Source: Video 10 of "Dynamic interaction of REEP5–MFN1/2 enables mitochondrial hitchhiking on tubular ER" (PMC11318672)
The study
The authors work in cultured mammalian cells on contacts between mitochondria and the endoplasmic reticulum (ER). They test whether REEP5, a protein that shapes ER tubules, and the mitofusins MFN1/2, proteins of mitochondria, affect how mitochondria move and are distributed.

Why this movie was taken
It belongs to a set in which an ER protein is switched on with doxycycline and mitochondria are filmed before and after; companion movies use a REEP5 mutant or REEP6. A live U2OS cell (human) carries doxycycline-inducible mEmerald-REEP5, HaloTag-MFN2 (red, labels mitochondria) and BFP-KDEL (ER marker). Only the red channel is shown. Doxycycline (200 nM) and Trolox (5 µM) were added before imaging. Left panel (- REEP5): a 10 min window before REEP5 expression. Right panel (+ REEP5): a 10 min window after expression. The time between the windows is not stated. Laser-scanning confocal, one frame every 15 s; each panel's clock runs 0 to 585 s. White arrowheads were added by the authors. Scale bars 5 µm.

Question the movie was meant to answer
Does mitochondrial movement differ before and after REEP5 expression, and if so, how?

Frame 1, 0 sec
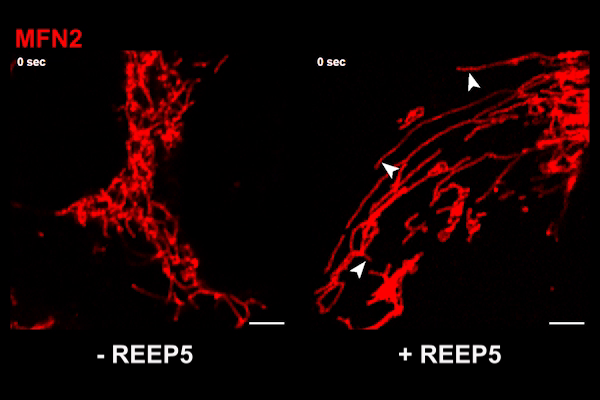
U2OS mitochondria are tubules that fuse, divide and travel along microtubules, driven by kinesin and dynein, while ER tubules ride many of the same tracks and touch them. HaloTag-MFN2 marks the outer membrane, where mitofusins drive fusion; a fraction of MFN2 has also been reported at ER contacts. REEP5 inserts hairpins into the ER membrane and bends it into tubules. Switching it on tests whether an ER-shaping protein can change how mitochondria move, possibly by coupling them to the ER through mitofusins. The ER itself is not shown.

Before REEP5 expression, the mitochondria form a crowded, interwoven network along the cell's body and its branching arms, with only a few free tubules at the edges. In the post-expression window, many are drawn out into long, thin, nearly parallel tubules sweeping from a dense mass toward the periphery, as if aligned along tracks, probably microtubules. Arrowheads mark three of their ends or side branches. Other mitochondria form isolated, thickened clumps, which could reflect tethering or the extra MFN2, since mitofusin overexpression is known to cluster mitochondria.

So the distribution already differs as this window opens, though a change in cell shape could contribute. One frame cannot show whether movement differs.

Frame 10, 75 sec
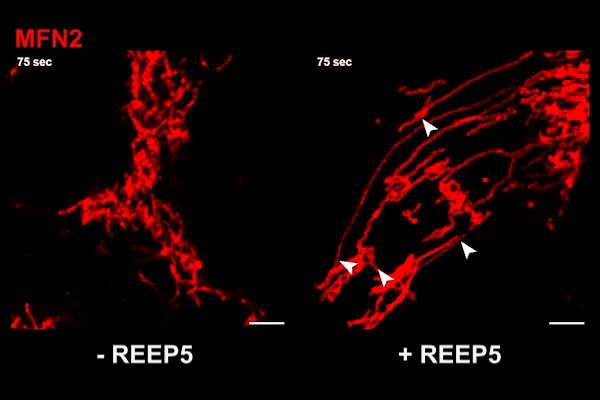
After REEP5 expression, mitochondria are being pulled out from their tips, and one already travels free. One long tubule advances about 15 µm toward the periphery in the first 60 s, fastest after 30 s (near 0.35 µm/s), and reaches the distal cluster. That is within the range of motor transport. It lengthens along a smooth curve while its rear stays in the arm, and becomes thinner and fainter, as expected if a motor, probably kinesin, pulls the leading end along a microtubule. In other cells such thin tubules are drawn out by the kinesin KIF5B, mostly at ER contacts (PMC7478960). By 30 s the front of the uppermost tubule is a separate mitochondrion about 6 µm long, and both its ends then shift outward near 0.2 µm/s. A second tubule behind it runs outward in bursts and meets a short peripheral mitochondrion by 75 s.

Traffic runs both ways. From 30 s the thickened clump sends thin tubules back toward the cell body, perhaps by dynein; one reaches the central cluster by 60 s, but its tip then lies 2 to 3 µm short of it. A side branch meets the clump by 15 s and persists as a bridge; whether the membranes fused is unresolved.

Before expression, mitochondria mostly jostle in place and the network keeps its outline. Movement therefore does differ here, although crowding may hide some of it, and ER coupling remains untested without the ER channel.

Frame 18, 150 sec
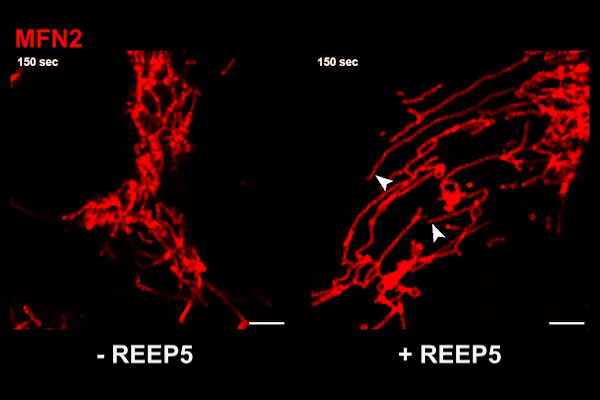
Pulling now ends in breakage and relinking, so the post-expression network is being remodelled as well as stretched. The long tubule that had reached the distal cluster is still continuous at 90 s, but by 105 s it has split, leaving a gap of roughly 8 µm between its inner part and a short distal stub. So wide a gap within 15 s suggests recoil of a membrane under tension, perhaps after DRP1-driven fission, though part of it leaving focus could add to it. A neighbouring tubule from the looped bundle beside it then grows outward, meets the stub by 120 s and forms one continuous line. Mitofusins could have fused them, but overlap looks the same here.

Inward, a tubule from the distal cluster appears by 90 s, extending at least 5 µm past the side-branch bridge in 15 s. By 105 s its tip reaches the place of a small three-pronged mitochondrion, no longer separate; the fork it now carries is probably that mitochondrion, joined or overlapping. Its link to the thickened clump at 135 s is gone by 150 s. The clump's own inward tubule touches the central cluster from 90 s and by 135 s runs unbroken to the central mass, but that last stretch has parted by 150 s, so some contacts are brief.

Before expression, free tubules at the edges extend and shift, but the interwoven core keeps its shape.

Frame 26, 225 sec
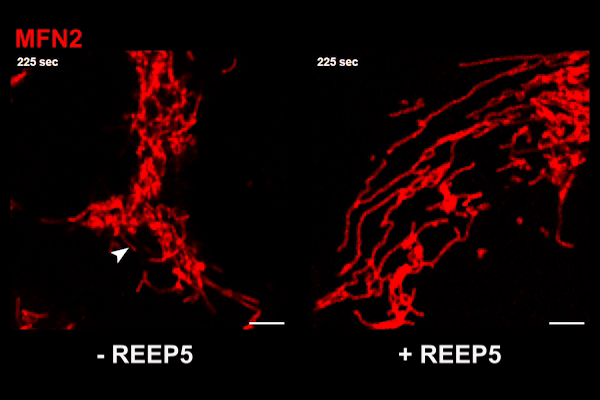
After REEP5 expression, a whole mitochondrion travels outward. What was left of the long broken tubule separates from its inner part by 165 s, leaving a gap of about 3 µm, and then moves as one piece: from 165 to 210 s its front and rear each gain about 9 µm, near 0.2 µm/s. It retraces the course the tubule held before it broke, as expected if both used the same track. By 225 s the front has stalled and the body has buckled. Movement without the inner connection favours force on the organelle itself, probably from motors or from a moving ER tubule, over pushing by the inner network.

The fastest event comes from the outer end of the thickened clump, which sends out a straight, thin tubule of about 8 µm between 180 and 195 s, at least 0.5 µm/s. It is gone by 210 s, by retraction or loss of focus. A tubule growing outward from the inner end of the clump's tubule meets the one from the distal cluster by 180 s, but that bridge is broken by 225 s.

Before expression, mitochondria are not immobile: a marked tubule at the core's edge gains about 3 µm from 180 to 195 s, as fast as many runs after expression, falls back by 210 s and partly re-extends. Its excursion is short, and the core keeps its outline.

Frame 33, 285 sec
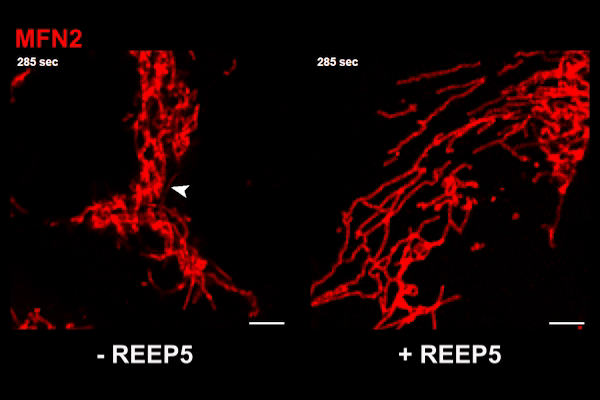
After REEP5 expression, whole mitochondria are drawn away from the central mass. The uppermost tubule's tip advances about 9 µm in 60 s and its inner end comes free; the neighbouring tubule also loses its inner connection. This supports force on individual organelles. Another tubule runs out from the outer bundle and by 255 s meets the tip of the mitochondrion that had detached earlier; by 270 s the leading tip lies at least 5 µm farther out, at 0.35 µm/s or more.

The outer end of the thickened clump sends out another fast tubule, about 11 µm into mitochondria-free cytoplasm between 240 and 270 s (near 0.4 µm/s). It thins toward its tip, then by 285 s has shortened about 4 µm and bears side branches. Pulling by a motor or moving ER tubule, then detachment and elastic recoil, would fit. Meanwhile, parallel tubules become cross-connected into an open mesh, though fusion and overlap remain indistinguishable.

Before expression, a faint, thin tubule emerges beside the core and tubules along the lower arm rearrange, but the main network keeps its shape, apart from a slow drift shared by neighbouring mitochondria.

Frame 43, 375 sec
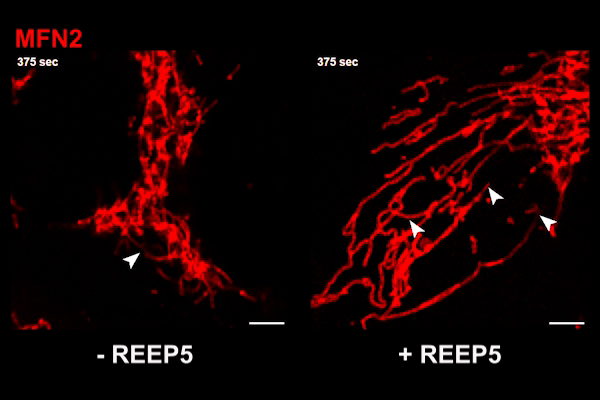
After REEP5 expression, the tubule from the clump's outer end resumes its run toward the central mass. Its tip covers about 17 µm by 375 s, in bursts: roughly 5 to 6 µm from 300 to 315 s, a stall until 345 s, then about 7 µm in 15 s (near 0.5 µm/s). A kink stays where the tip had stalled while a thinner tube is drawn out beyond it, as if the tip were pulled and the older part anchored. Inward direction suggests dynein, though a moving ER tubule could carry it too. The tip ends close to the central mass's lower extension without clearly joining it.

The thickened clump unravels into strands running toward both the central mass and the distal cluster, so it was not a fixed aggregate. The freed upper mitochondria fold into hooks and loops, consistent with lost tension. One of them regains a link: by 375 s its kinked inner end meets a tubule extending from the central mass.

Before expression, two faint tubule ends below the core seem to line up into a thin arc, and the lower arm's tip thins and breaks up, while the core keeps its shape.

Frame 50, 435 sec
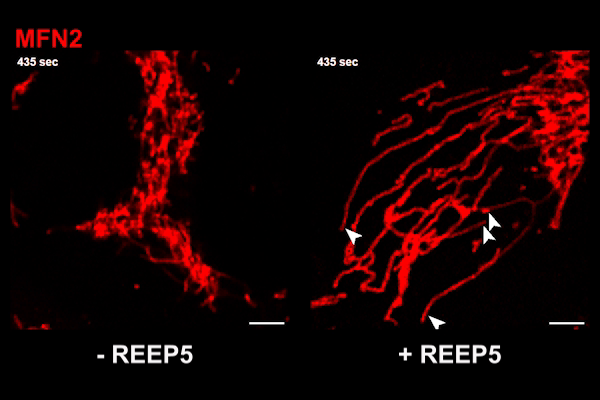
Mitochondria in the post-expression window keep running in both directions, making and breaking links. The upper tubule, newly relinked to the central mass, straightens through its kinked junction by 390 s, as expected of a joined membrane under tension. It then stretches its tip about 12 µm outward, slowly at first and then at about 0.3 µm/s after 405 s. It curves alongside its neighbour, as expected if both follow the same tracks.

A tubule running from the thickened clump past the central cluster extends inward about 6 µm and seems to meet a branch of the central mass by 405 s. The bridge spans 420 s but has parted by 435 s, leaving a gap of about 3 µm.

The long outer tubule straightens by 405 s as its inner tip nears the mass, suggesting tension. By 435 s its distal end lies about 6 µm from its former anchorage, consistent with detachment or fission followed by recoil. Its inner end now meets a thin, Y-shaped bridge that runs faintly but unbroken from the central cluster to the central mass; fusion or overlap is possible. A further tubule advances inward at 0.3 to 0.4 µm/s.

Before expression, the thin arc below the core persists and the core keeps its shape.

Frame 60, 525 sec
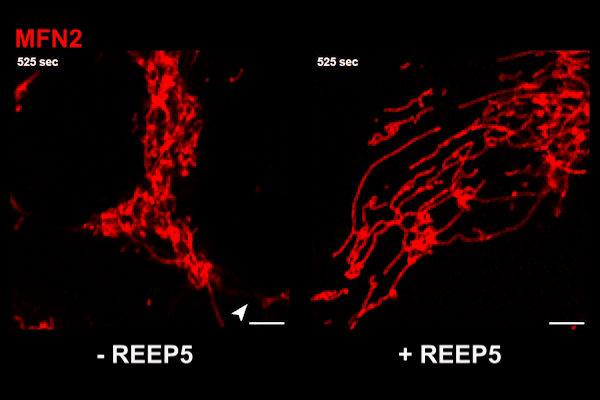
Mitochondria in the post-expression window now make a link that lasts. By 450 s the long outer tubule's free end has shortened another 2 to 3 µm, while the thickened clump's thin tubule has drawn back 3 to 4 µm. By 465 s they form one line with a sharp kink, either because the clump's tubule ran out to its partner or because the free end swung across. The kink smooths by 480 s, and the bridge stays continuous to 525 s as it bends and shifts. Its moving as one unit favours mitofusin-driven fusion over crossing, though matrix mixing was not tested. The thin bridge between the central cluster and the central mass, already present at 435 s, also persists, so two routes now join the clump's side to the mass. The bridge that had parted at 435 s is not restored.

Breakage continues too: by 465 s the upper tubule has lost its connection to the central mass. Its new inner end then hardly moves to 525 s, arguing against strong tension there.

Before expression, the lower arm sends out a thin tubule several micrometres long, beside a marked faint strand that fades. Peripheral motility is therefore present without REEP5, but the core keeps its shape.

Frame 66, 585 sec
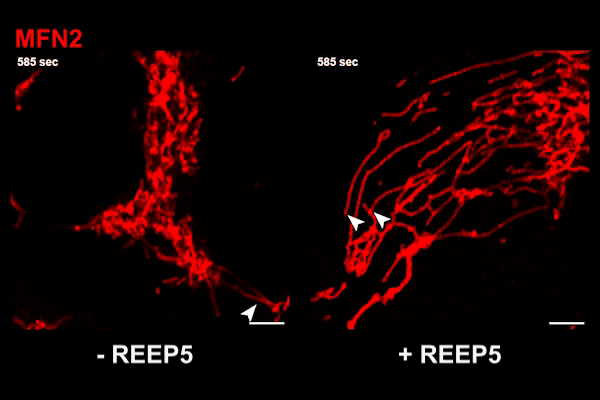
After REEP5 expression, mitochondria keep making directed runs to the end of the window. The curled, detached upper mitochondrion uncoils into a straight tubule. Its marked tip gains about 11 µm, mostly after 555 s at roughly 0.25 µm/s, alongside a long neighbour. Shared curvature suggests a shared track, perhaps with kinesin or a moving ER tubule supplying force. By 570 s it has separated from trailing fragments, leaving a rounded rear end. A second marked tip advances more slowly, while another tubule, near the uppermost edge of the cell view, lengthens outward by roughly 9 µm. The lower bridge to the central mass straightens and persists, whereas a side branch on the clump's outer strand, prominent at 555 s, is gone by 570 s.

Before expression, the marked faint strand resolves into two thin tubules linking the lower arm to a peripheral group, partly perhaps through focus; the core keeps its shape.

REEP5 is therefore associated with more frequent, longer-range movement and spreading here. One cell without the ER shown cannot establish ER–mitofusin coupling or exclude changed cell shape.

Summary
Mitochondria are carried by microtubule motors and may also be moved through contacts with ER tubules, while fusion and fission remake their connections. Before REEP5 expression, the MFN2-labelled network keeps its crowded core from 0 to 585 s, apart from a slow drift shared with its neighbours; only peripheral tubules make short excursions or form thin links. After expression, long tubules already fan out at 0 s, so redistribution may have begun before this window. Tips then run both outward and inward, typically at 0.2–0.5 µm/s, within the motor range. One tubule reaches the distal cluster by 60 s and breaks by 105 s; its remainder is a free mitochondrion by 165 s and moves about 9 µm as one piece by 210 s. Between 285 and 375 s, a tubule from the thickened clump runs about 17 µm inward in bursts. The clump unravels into strands, and bridges form and part; two to the central mass, formed by 435 and 465 s, last to the end or nearly so. Directed runs continue to 585 s. Pulling at tips, probably by motors or moving ER tubules, with breakage and relinking, fits this behaviour.

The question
Yes, movement differs: after REEP5 expression, mitochondria make more frequent, longer, directed runs and remodel their links repeatedly, whereas before it the core keeps its shape and movement is mostly short and peripheral, though single bursts can be as fast. With drift removed, frames 150 s apart share about 66% of their combined labelled area before expression and 35% after. The companion films lack so large a drop: 53% to 63% with the REEP5 mutant and 56% to 50% with REEP6. Frames at 0–75, 150–210, 285–375 and 435–585 s show the difference best. The movie answers partly. The difference is clear in this cell, but its cause is not. Each film shows one cell, cell shape and crowding differ between windows and affect this overlap, the interval between windows is unknown, and extra MFN2 is present throughout. Neither the ER nor REEP5 is shown, so coupling through mitofusins is untested; many cells, the ER channel and cells lacking MFN1/2 are needed.

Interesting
1. Tubules are drawn out from their tips while older parts stay behind, and a kink marks a former stall point (345–375 s). Local anchors may resist pulling at the tip. In other cells, KIF5B draws out thin mitochondrial tubules, mostly at ER contacts (PMC7478960). Moderately sure; image microtubules and ER together, then inhibit kinesin or dynein acutely.

2. Long tubules sometimes break and leave wide gaps (90–105 s), or shorten after a run (270–285 s), suggesting stored tension; yet one later break (by 465 s) shows no recoil of the outer piece. Tentative, because focus loss could mimic this. Laser-cut tubules and measure recoil, image in three dimensions, and block DRP1 to separate fission from mechanical rupture.

3. The thickened clump, compact at 0 s, opens into strands, and its bridges differ widely in lifetime: some part within 15–45 s, while one formed by 465 s lasts to the end. Clustering may be reversible, with lasting bridges reflecting completed fusion rather than tethering. The unravelling is clear, the fusion uncertain. Photoactivate a matrix marker in one partner and look for transfer, and compare a fusion-defective MFN2 in cells lacking endogenous mitofusins.

